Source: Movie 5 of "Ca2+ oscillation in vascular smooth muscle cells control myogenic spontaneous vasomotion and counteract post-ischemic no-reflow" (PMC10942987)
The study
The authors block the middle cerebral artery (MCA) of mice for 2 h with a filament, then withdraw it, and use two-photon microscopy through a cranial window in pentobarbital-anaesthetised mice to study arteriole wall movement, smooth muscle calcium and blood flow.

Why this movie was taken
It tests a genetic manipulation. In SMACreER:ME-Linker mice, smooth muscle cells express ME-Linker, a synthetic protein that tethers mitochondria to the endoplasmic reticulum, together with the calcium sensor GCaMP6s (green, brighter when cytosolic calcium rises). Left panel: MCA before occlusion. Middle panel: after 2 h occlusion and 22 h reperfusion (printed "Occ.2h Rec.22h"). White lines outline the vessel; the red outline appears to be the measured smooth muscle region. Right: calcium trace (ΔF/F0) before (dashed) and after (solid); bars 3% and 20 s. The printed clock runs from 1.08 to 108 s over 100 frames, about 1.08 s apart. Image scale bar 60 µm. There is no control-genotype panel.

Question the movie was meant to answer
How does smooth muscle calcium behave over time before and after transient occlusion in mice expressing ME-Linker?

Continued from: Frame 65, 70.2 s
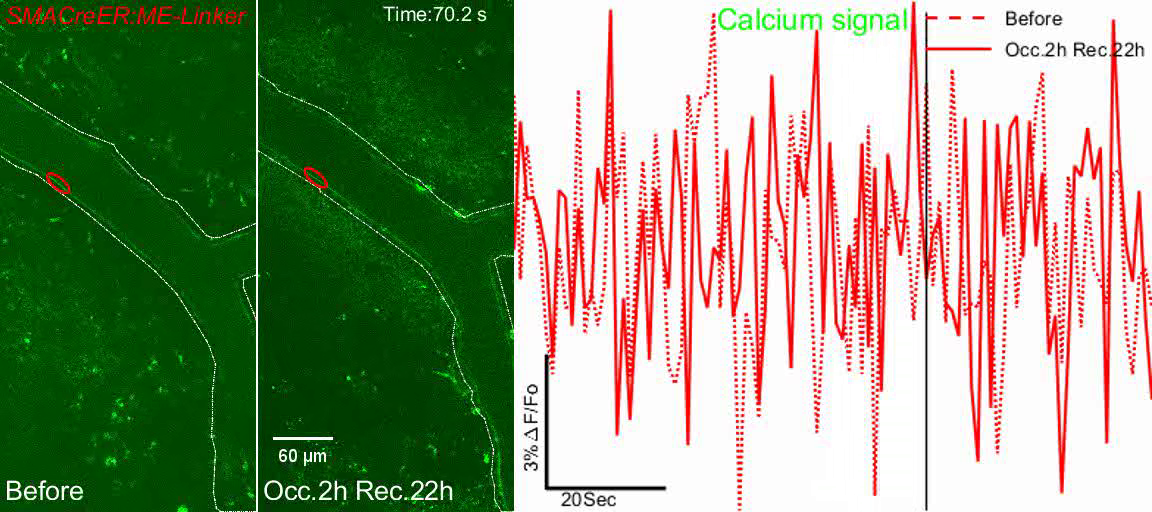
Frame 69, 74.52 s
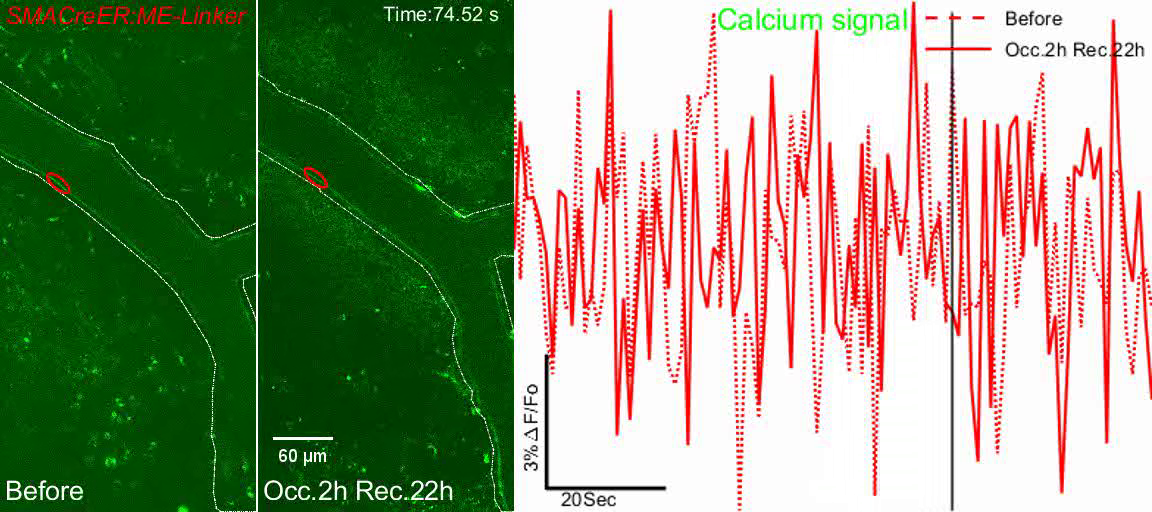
The reperfused smooth muscle does not follow its candidate transient with a second one, so nothing suggests a repeating cycle of ER release and refilling. GCaMP6s regains only about 1.5% over two samples to 72.36 s, loses about 2% in the next, then barely changes by 74.52 s. This fast-then-flat fall could reflect calcium pumped back towards rest, but a 2% change lies well inside the scatter seen throughout, so noise explains it equally well. The isolated 68.04 s peak therefore remains unsupported as a real release event.

The pre-occlusion region swings more widely: it drops about 4.5% by 71.28 s, partly rebounds, falls again, then jumps nearly 6% in one sample to 74.52 s. Four samples are too few to call the reperfused cells calmer, since they made equally large jumps just before. Neither wall brightens along its length and calibre holds, so neither vessel shows coordinated contraction.

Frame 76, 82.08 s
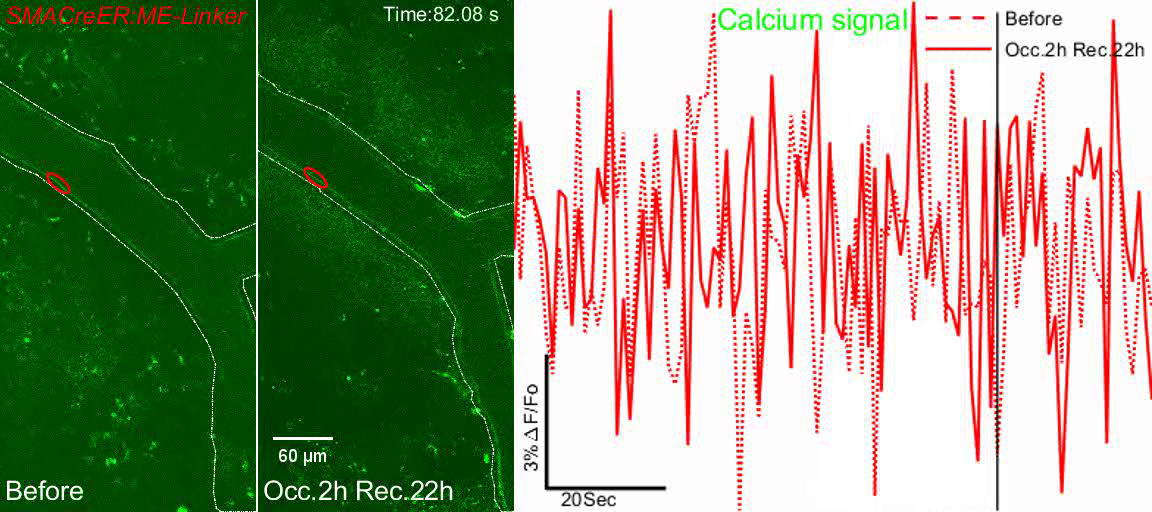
The reperfused smooth muscle ends its short quiet spell with swings unlike ordinary ER release and refilling. GCaMP6s jumps about 5% by 76.68 s, falls nearly 8% over the next two samples, then swings roughly 6.5 to 7.5% at every sample until 82.08 s. Reversing at every sample is shorter than a single smooth muscle transient of about 3.4 s. The three highs reach almost the same level, which could hint at the wall moving in and out of focus with undersampled breathing or heartbeat, though noise could do this too. The cells were therefore not calmer after the 68.04 s peak.

The pre-occlusion region looks more cell-like: after its one-sample jump to 74.52 s, it falls about 5.5% within roughly two samples, then stays near or slightly above its pre-jump level for about 4 s. Rapid entry or store release followed by pumping could produce this, but it is one event, and a further 4% drop in a single sample to 82.08 s shows that noise-like swings continue. Neither wall visibly flashes and calibre holds, so no coordinated contraction follows.

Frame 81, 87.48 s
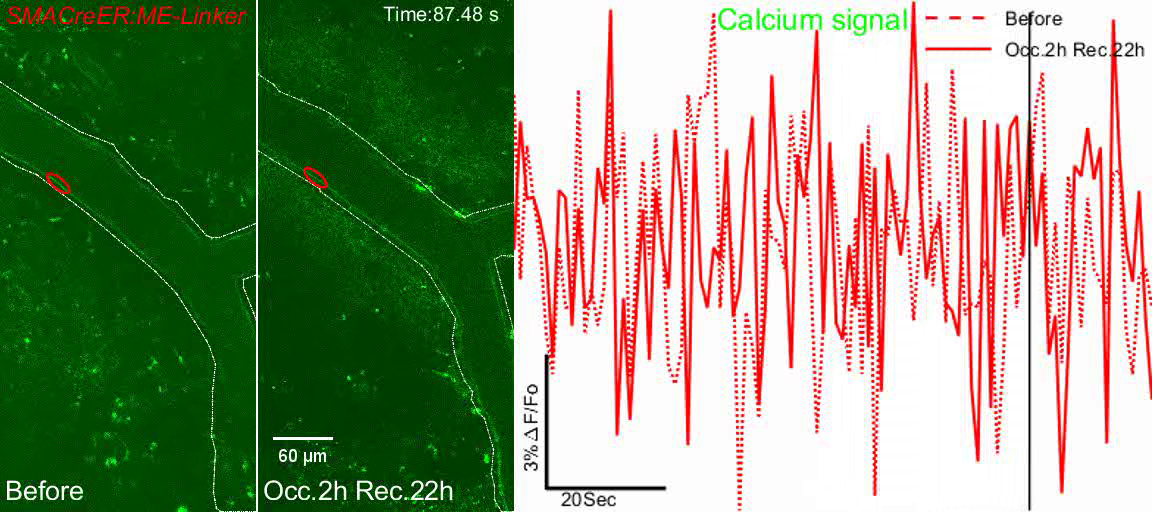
The reperfused smooth muscle may hold slightly higher calcium for these 5 s, but it still does not cycle. GCaMP6s stays in the upper half of its range, dropping about 2.5% by 83.16 s, recovering by 84.24 s and holding for one more sample, then losing and regaining about 3% by 87.48 s. Mild sustained entry or store leak could raise such a baseline, but the one-sample dips are as large as the supposed rise, so a run of noisy values explains it equally well. The highs return to nearly the same level as the three before them, which keeps movement through focus possible; higher peaks occur elsewhere.

The pre-occlusion region rises from its 82.08 s low by roughly 6.5% over two samples, falls about 3% in one, then climbs again towards 87.48 s. The first rise is graded enough for calcium entry, but its quick loss and ordinary size make it unconvincing. Neither wall visibly flashes and calibre holds, so no coordinated contraction follows.

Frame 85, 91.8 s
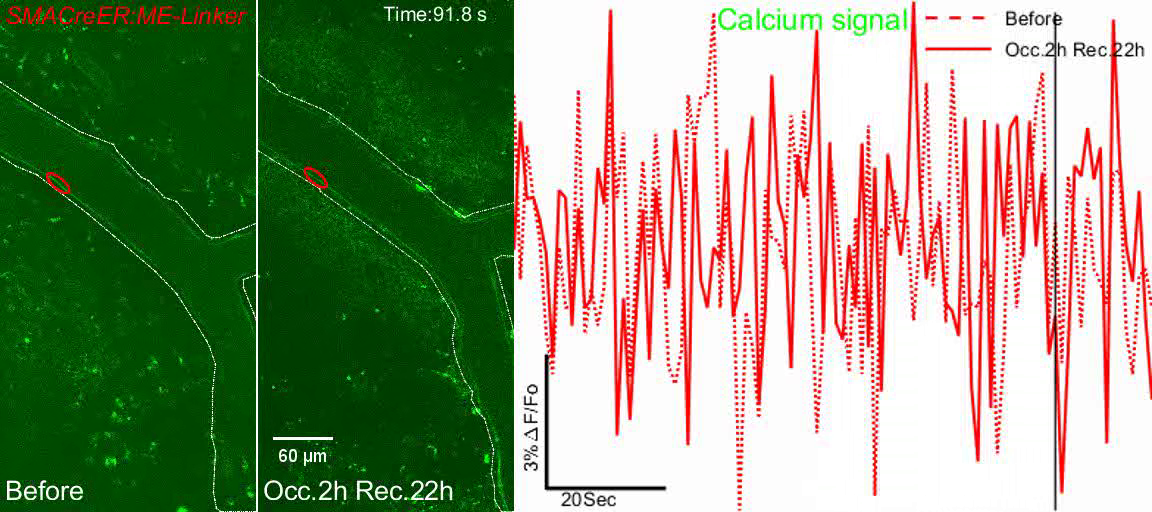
The reperfused smooth muscle loses its slightly raised calcium signal, ending that hint of sustained entry or store leak. GCaMP6s falls nearly 3% by 88.56 s, regains about half, drops about 4% in one sample to 90.72 s, then recovers by less than 1%. The low signal at the end could mean pumps have returned calcium toward rest, but steps of this size occur throughout, so noise explains it as well.

Before occlusion, the region finishes a climb of about 5% that began near 85 s and peaks at 89.64 s. That pace fits calcium entry or store release, yet roughly 6% is gone by the next sample, much like the abrupt end of its earlier high episode. Both regions drop at 90.72 s and partly rebound at 91.8 s, another chance match in a relationship that keeps changing.

Neither wall visibly dims as these signals fall, and calibre holds, so no coordinated relaxation is visible.

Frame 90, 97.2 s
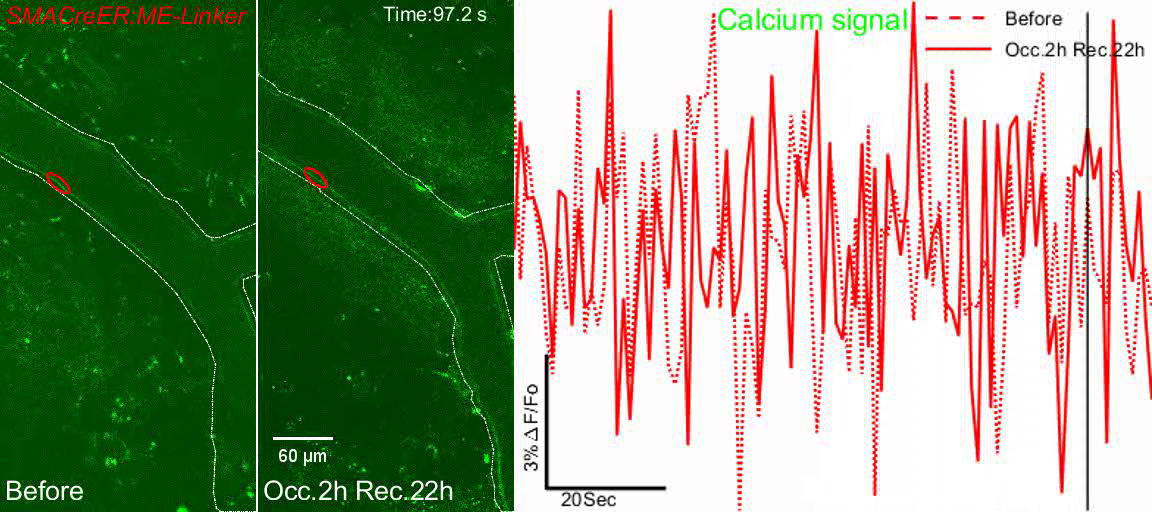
The reperfused smooth muscle may enter another spell of higher calcium, its clearest sustained rise since about 87 s. GCaMP6s first loses about 4% to its lowest value in the recording at 92.88 s, so the low signal at 91.8 s was not a settled resting level. It then climbs roughly 7% over two samples and stays high, adding about 1% by 97.2 s. Store release or calcium entry could produce a rise that holds, but it starts from a deep one-sample plunge that pumping of resting calcium would hardly give, so noise, or the wall leaving and re-entering focus, probably contributes.

The pre-occlusion region turns the same way at most samples: down at 92.88 s, up at 93.96 s, down by 96.12 s and up at 97.2 s. However, it does not hold a high level. The match is no closer than unrelated traces of this length will show by chance.

Neither wall visibly flashes and calibre holds, so no coordinated contraction follows.

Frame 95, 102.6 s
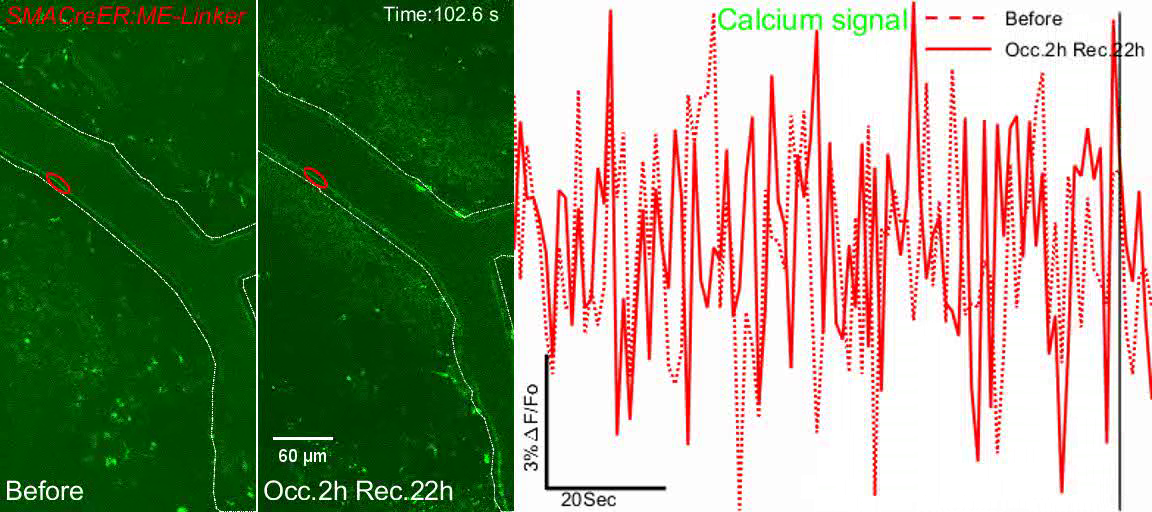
The reperfused smooth muscle's high-calcium spell ends in a way cells would not readily produce. GCaMP6s stays high until 99.36 s, a spell of about 4 s that could fit sustained entry or store release, then loses nearly 7% by the next sample and regains more than 9% by 101.52 s, one of its highest values. A cell clearing its calcium and refilling within two samples would be quick for smooth muscle, whose transients usually last about 3.4 s. Noise fits better, and the wall briefly leaving focus remains possible. The peak stands only about 3% above the preceding plateau. It falls by roughly 3% to 102.6 s, more like calcium clearance than the earlier plunges, but one step cannot establish a tail.

The pre-occlusion region falls about 2.5% over three samples, fastest first, as pumping would predict, but this lies within the scatter. It then jumps about 3% at 101.52 s and holds. Neither wall visibly flashes and calibre holds, so no coordinated contraction follows.

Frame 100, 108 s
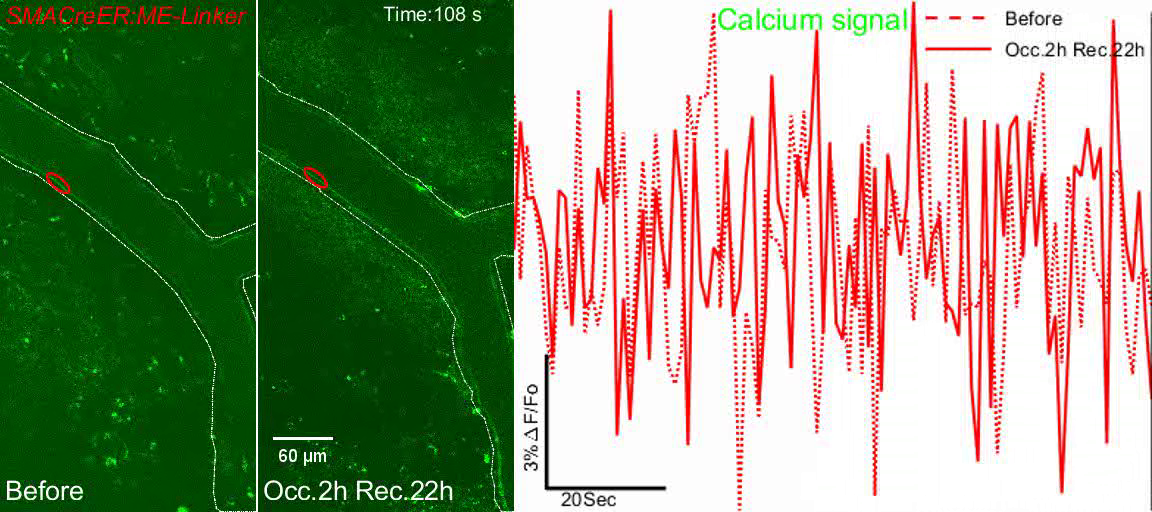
The reperfused smooth muscle now gives its most cell-like clearance. From the 101.52 s peak, GCaMP6s falls about 3%, then 2%, then under 1%, reaching a low at 104.76 s. This slowing tail fits calcium pumped into the ER and out of the cell, though the near-instant 9% rise before it keeps noise plausible. The signal then regains about 2% and falls nearly 5% over two samples, ending low without a comparable peak. The pre-occlusion region loses about 4.5% over two samples, partly recovers and nearly levels off. Neither wall visibly flashes and calibre holds.

Over 108 s, neither vessel shows coordinated vasomotion, and swings are as large after ischaemia as before it (SD 2.35% and 2.25%). In the study's linker-free vessel, about a dozen flashes of 8 to 21% before occlusion give way to fluctuations less than half as large a day later. The ME-Linker region shows no such loss, which could mean that tethering protects the cells. But its signal before ischaemia is already as small as the injured linker-free one, so there was little left to lose: the linker may blunt calcium cycling, or the dim sensor may hide it. Matched littermates are needed.

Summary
Smooth muscle cells set MCA calibre: cytosolic calcium, supplied by entry and ER release and cleared by pumps, drives contraction. In anaesthetised mouse cortex, these cells give about 7 GCaMP6s signals a minute, near 60% ΔF/F and 3.4 s long (PMC8294852). ME-Linker tethers mitochondria to the ER; enforced contacts raise mitochondrial calcium uptake in cell lines (PMC5964177).

Over 108 s, neither ME-Linker vessel showed such activity. No wave ran along the dim wall, and calibre held within about 1 µm, at 50 to 55 µm between the walls in both conditions. The measured region fluctuated within about 11% ΔF/F0, each sample almost unrelated to the last, with dips as large as peaks and no correlation between days. Noise probably dominates; the bright bodies barely shift, so sideways motion is unlikely.

A few episodes looked more cell-like: before occlusion, a high spell from about 30 to 34.6 s; after reperfusion, a brief peak at 68.04 s, a high spell from about 95 to 99 s, and a slowing fall from 101.52 to 104.76 s. None recurred regularly or stood above the scatter.

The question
In these ME-Linker mice, measured calcium fluctuates irregularly and equally before occlusion (SD 2.25%) and after 22 h reperfusion (SD 2.35%), with no clear slow rhythm. The complete trace, visible from 1.08 s, shows this best; frames at 36.72, 56.16, 87.48 and 108 s show walls without flashes or calibre change.

The study's linker-free recording gives the contrast. Before occlusion, its measured cells flash about a dozen times in 108 s, irregularly and 8 to 21% above baseline; after reperfusion the fluctuation falls by more than half (SD 6.3% to 2.8%), apart from one slow rise late on. ME-Linker cells show no such fall. That fits protection, but their pre-occlusion signal is already as small as the injured linker-free one, so the movie cannot separate preserved calcium cycling from cycling that was blunted, or hidden by weak signal, from the start. It compares one small region per condition in different animals; matched littermates and several vessels are needed.

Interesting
First, bright bodies sit on the reperfused wall near the fork and further along it, steady throughout and less evident before occlusion. They could be calcium-loaded smooth muscle or autofluorescent perivascular macrophages; a different focal plane could also reveal them. In the linker-free movie, spots beside the vessel emit in both channels, unlike the GCaMP6s wall, which favours autofluorescence for similar spots here. Confidence in their presence is high, in identity low to moderate. Spectral imaging, macrophage and smooth muscle markers, and z-stacks would test this.

Second, large calcium flashes are already missing before ischaemia. ME-Linker may blunt store cycling at baseline. Anaesthesia alone is a poor explanation if, as in the study's design, the flashing linker-free mouse was also under pentobarbital; weak expression remains possible. A slight excess of slow variation near 0.05 to 0.15 Hz before occlusion (about 34% of the variance, against 22% for pure noise) is only a hint of hidden cycling. Confidence is high that large flashes are absent, low for the cause. Compare littermates, imaging ER, mitochondrial and cytosolic calcium.

Third, a rapid one-sample reversal does not by itself rule out calcium: linker-free flashes also collapse within a sample or so. Size, the equal weight of dips and peaks, and the lack of recurrence are better grounds for suspecting noise. Nor can the frames show whether neighbours joined the small swings, since these barely show in the measured cells themselves. Confidence is moderate. Faster imaging with a calcium-insensitive reference, multiple regions and blockers of store release and gap junctions would distinguish local release from noise.

